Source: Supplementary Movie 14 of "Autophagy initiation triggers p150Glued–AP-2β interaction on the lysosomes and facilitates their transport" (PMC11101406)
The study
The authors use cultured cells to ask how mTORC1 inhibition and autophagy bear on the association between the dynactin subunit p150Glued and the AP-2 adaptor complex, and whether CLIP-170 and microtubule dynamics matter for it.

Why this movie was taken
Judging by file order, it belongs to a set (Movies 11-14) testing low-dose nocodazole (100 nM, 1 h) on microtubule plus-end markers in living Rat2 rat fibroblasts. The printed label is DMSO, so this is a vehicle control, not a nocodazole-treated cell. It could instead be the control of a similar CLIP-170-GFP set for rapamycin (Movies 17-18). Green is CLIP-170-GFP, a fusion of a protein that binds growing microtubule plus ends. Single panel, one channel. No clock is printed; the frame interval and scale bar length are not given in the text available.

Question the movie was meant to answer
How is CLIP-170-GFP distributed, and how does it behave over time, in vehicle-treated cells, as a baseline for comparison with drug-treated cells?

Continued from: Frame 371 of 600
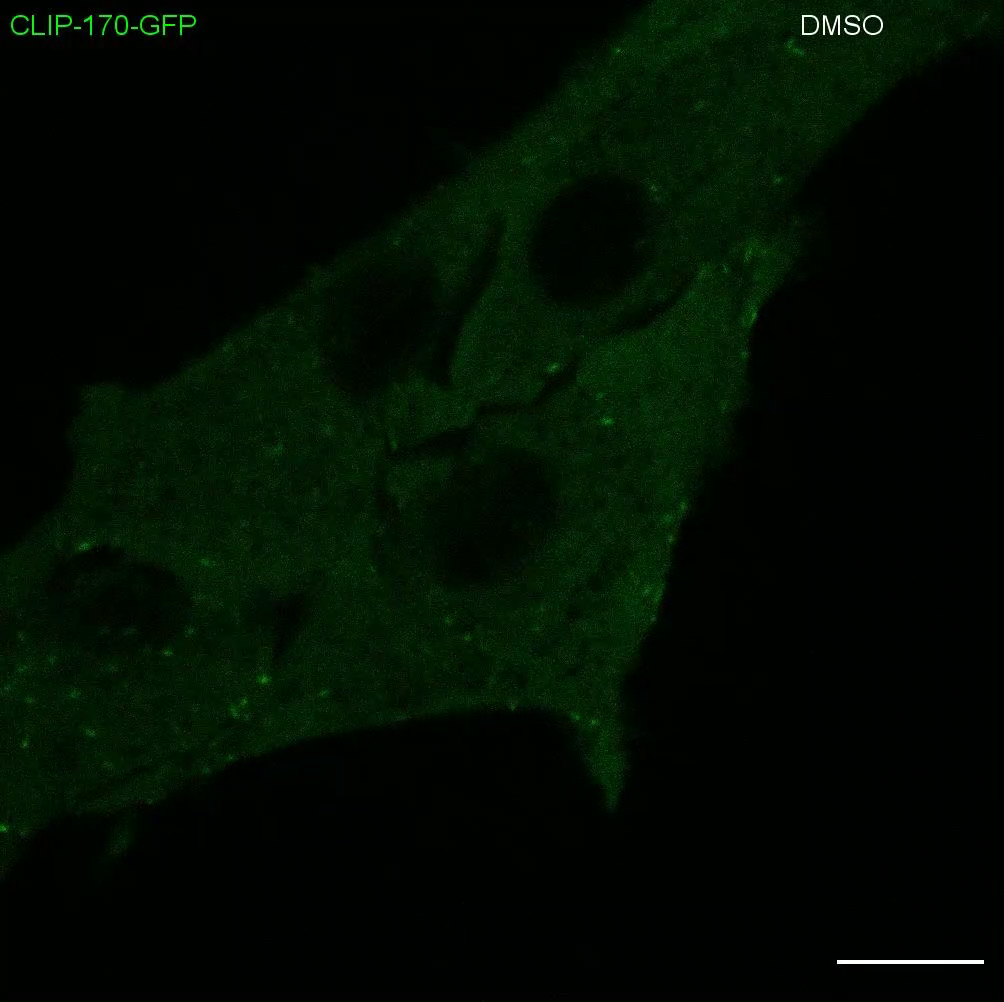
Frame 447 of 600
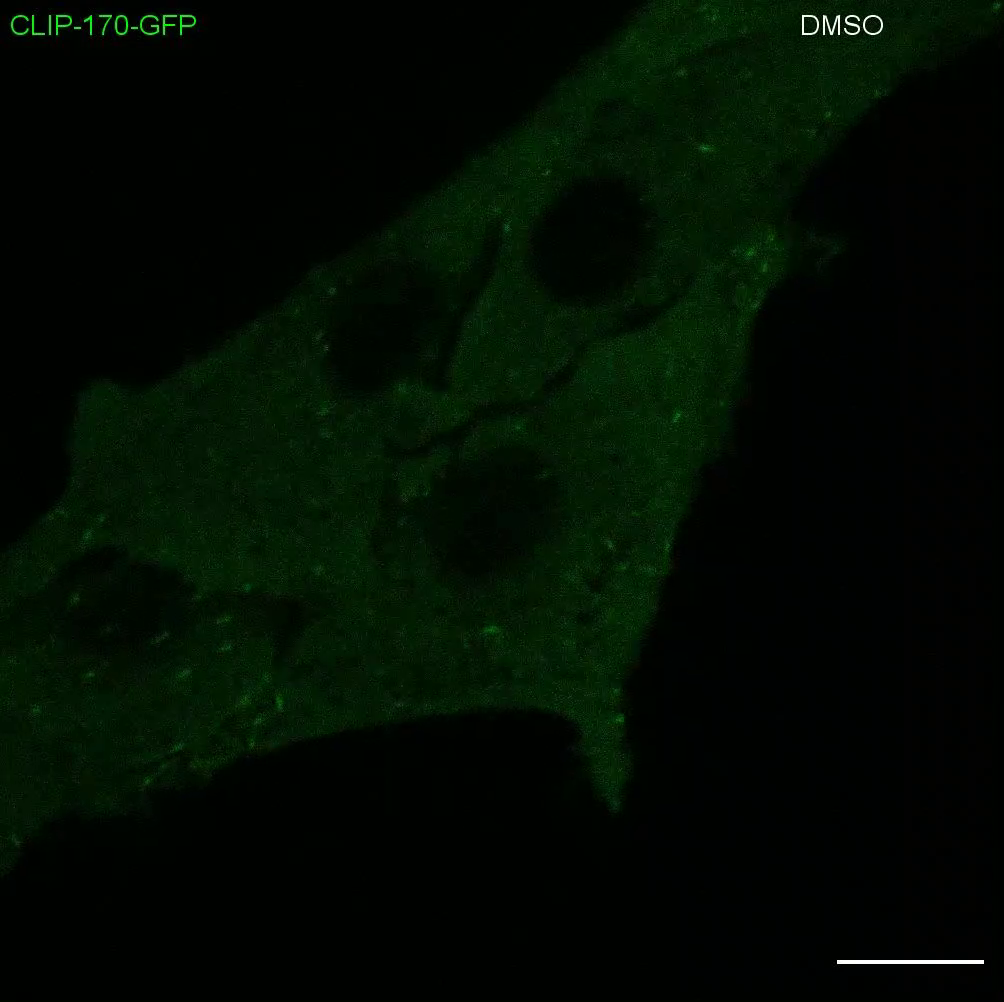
Microtubule growth picks up for a while and then sinks again. In the lower-left cytoplasm, CLIP-170-GFP tips become most numerous near frame 409, and the short spots of frame 371 give way to clearer streaks, many lying parallel by frame 447. Across the field, bright tips rise by about a quarter to frame 421, then fall by frame 447 to slightly below where they began. The local recovery is therefore another burst and does not restore the earlier level. Along the lower free margin, tips become plentiful by frames 384–396 and then thin out, while the patch beside the central nucleus brightens with tips around frame 409 and fades again.

The edge remodels independently of this. The tuft at the mouth of the central cleft extends outward as a faint ruffle from about frame 397, with tips concentrated behind it rather than in it, as expected if actin drives it. A small lower-left protrusion is lost, and the corner wedge sends out a brief side branch near frames 409–423 but otherwise holds.

Two round dark areas near the lower free margin stay in place through the whole interval. They exclude soluble CLIP-170-GFP, so they are probably vacuoles or other organelles.

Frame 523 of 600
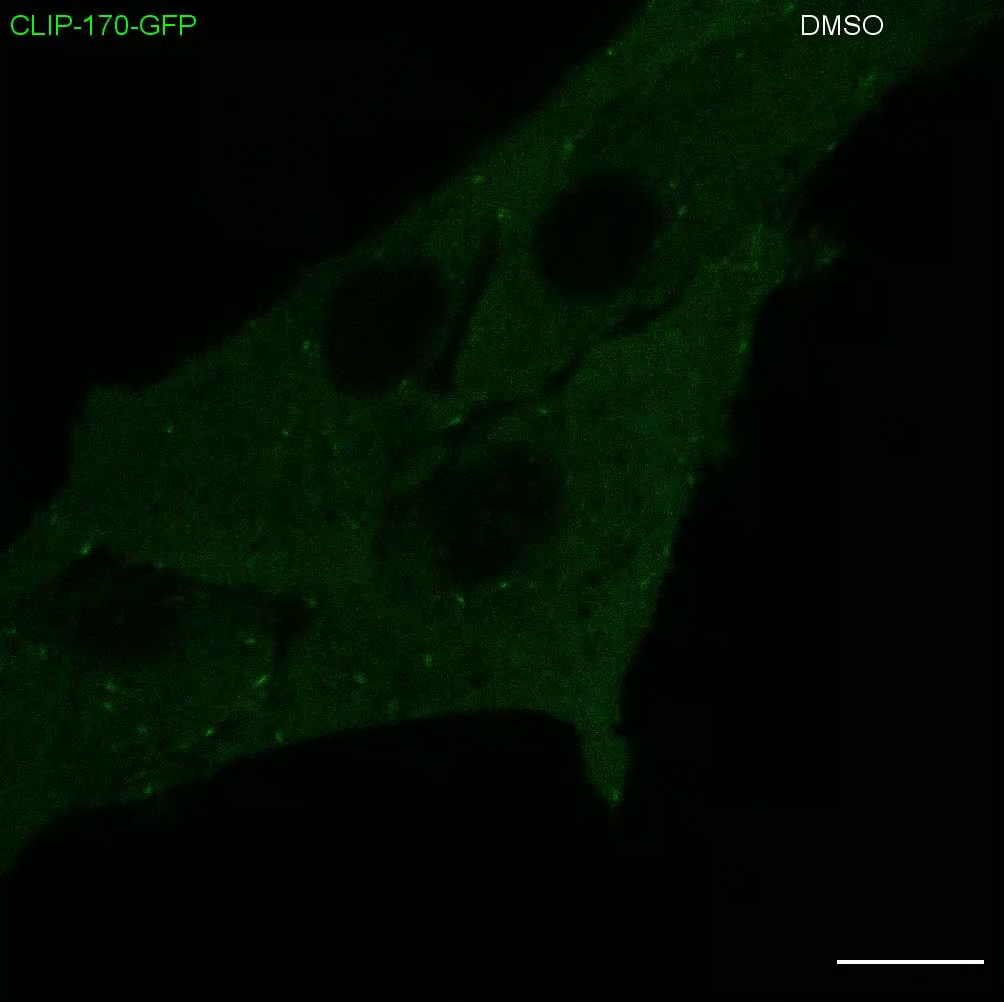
Microtubule growth passes from one region to another while its overall level keeps falling. At frame 460, CLIP-170-GFP tips line the free margin from the mouth of the central cleft to the corner wedge. They concentrate above the wedge through frame 485, when the field as a whole has few bright tips, then thin out there as a looser group appears below the central nucleus, clearest at frame 510 and mostly dispersed by frame 523. These are probably separate cohorts, since individual ends cannot be followed between them.

The wedge lengthens slightly near frame 473, with a tip inside it, and is back to its earlier length by frame 523, when another tip sits at its very end. Growing ends still reach the cortex there, without a lasting change in the protrusion.

Two round dark areas near the lower free margin persist, while fainter ones around them come and go. Such stability suits vacuoles or other large organelles that exclude soluble CLIP-170-GFP. The central cleft's inner end and the neighbouring diffuse patch become less distinct by frame 523. The patch narrows to a thin band between the nucleus and the cleft, so local shape change probably contributes, with defocus another possibility.

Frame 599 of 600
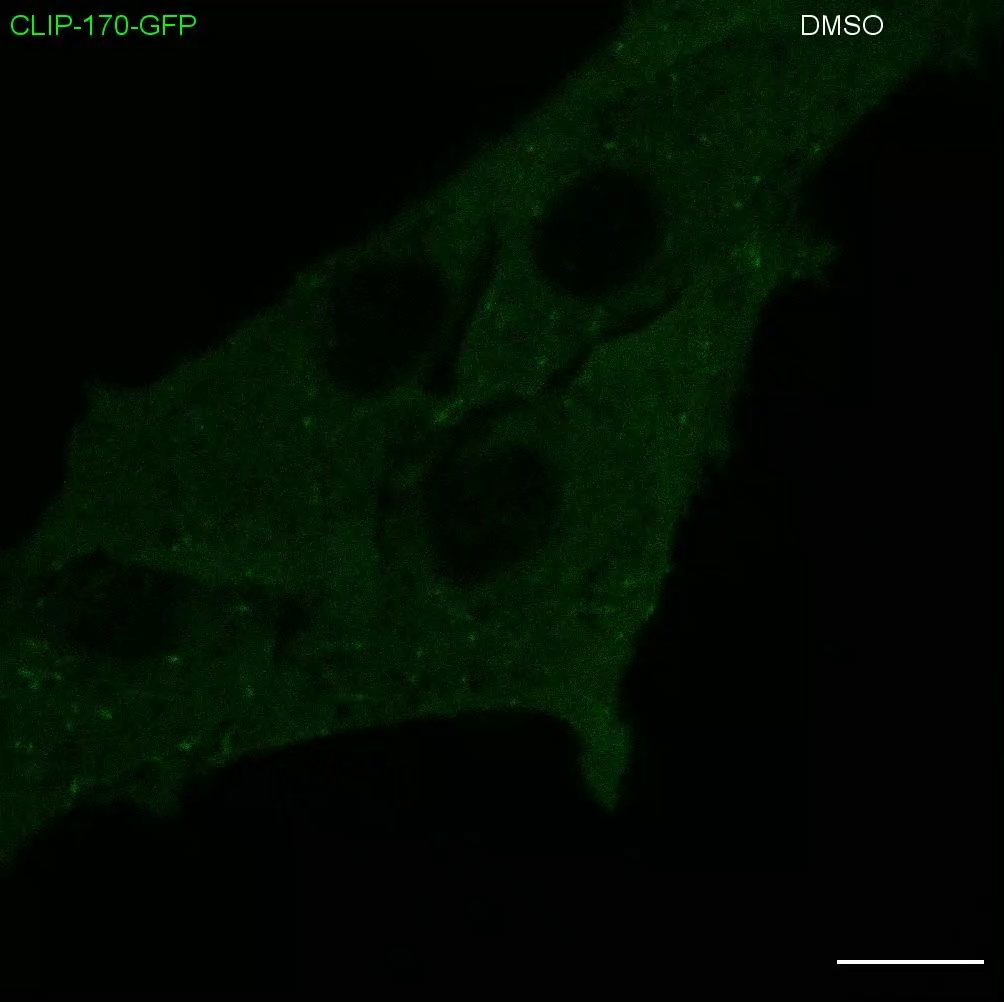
Microtubules keep growing to the end of the recording, again in local bursts, but with fewer, dimmer and shorter CLIP-170-GFP patches. Below the central nucleus, tips increase by frames 536–548. By frame 561 they lie closer to the lower margin and corner wedge, then thin out by frame 599, as expected of a cohort growing outward. Tips also line the free margin through about frame 561, while the lower-left cytoplasm gains tips again by frames 586–599. Fresh streaks then appear at the inner end of the central cleft, so growth there has resumed.

The wedge stays about the same length whether or not a tip occupies its end, which again suggests that actin and adhesion maintain it. The cleft's inner end is clear again at frame 599, curving beside the central nucleus, so its blurring at frame 523 was temporary, probably from focus or local shape; the neighbouring patch remains faint.

Bright tips hold steady at about half their number at frame 59, and those that remain advance about a quarter less per frame than at the start. The vehicle baseline is thus short-lived CLIP-170 patches on growing ends, constantly replaced over a soluble pool, but running down as the recording proceeds.

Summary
In these Rat2 cells, CLIP-170-GFP exchanges between a soluble cytoplasmic pool and growing microtubule plus ends. Other work shows that it tracks growing ends by binding EB1 and tubulin tails (PMC5354776). At frame 1, short streaks fill the cytoplasm and line the margins; by frame 29, traceable streaks advance along their own axes, confirming growing ends. Growth then comes in local bursts: a star of tips moving outward below the lower-left nucleus (frames 71–95), beside the central nucleus (frames 95–120, 158 and 258–270), and below it toward the margin (frames 112–137 and 536–561). Tips repeatedly line the central cleft, including frames 95 and 221.

The edge remodels more slowly. The lower spike hooks by frame 95, straightens by frame 221 and becomes a broad wedge by frames 371–447, probably through actin, whether or not tips occupy it. A ruffle grows at the mouth of the central cleft from about frame 397.

Beneath the bursts, growth runs down. Bright tips halve between frames 59 and 599, patches shorten, and tips advance about a quarter less per frame, while the soluble pool loses only about a seventh of its brightness.

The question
In vehicle-treated cells, CLIP-170-GFP forms short, transient patches at growing plus ends over a diffuse cytoplasmic pool largely excluded from nuclei, without coating long microtubule stretches. Frame 1 shows this distribution best; frames 1–59 show patches advancing, vanishing and being replaced, and later bursts show that turnover continues through frame 599. The movie answers the question clearly in qualitative terms, but only partly as a quantitative baseline. No frame interval or scale bar length is given, so speeds and lifetimes have only relative meaning: early tips advance a little under 1% of the scale bar per frame. The baseline itself also drifts, so a drug-treated cell should be compared over matched early frames. This single movie, without its drug-treated partner, cannot show any treatment effect.

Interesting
First, untreated growth slows during the recording. Fewer, shorter and slower patches over a nearly intact pool cannot be bleaching alone, and a second vehicle-treated CLIP-170-GFP cell from the study declines similarly (tip advance down by about a third). Shorter patches fit slower growth, since EB comet length follows growth speed in other cells (PMC8606533). Confidence in the decline is high; its cause is open, with light exposure or cooling possible, and focal drift may add to the loss of tips because some nuclei sharpen. Focus-locked, temperature-controlled imaging at several light doses, with EB1 in a second colour, would separate these.

Second, tips repeatedly line the central cleft (frames 1, 95, 221), which may mean that microtubules regrow along a persistent bundle or cortical track. The alignment is clear; its cause is uncertain. Tubulin and membrane labels, with tip tracking, would test it.

Third, four nuclei lie within a territory that the visible clefts only partly divide. A faint border runs along the lower-left nucleus to a small dark gap, so that nucleus probably belongs to a neighbouring cell, but the borders between the others do not close. This could be a multinucleate cell or tightly overlapping neighbours; confidence is low. Membrane labelling with z-stacks, or photobleaching of soluble GFP to test cytoplasmic continuity, would decide, which matters when counting tips per cell.

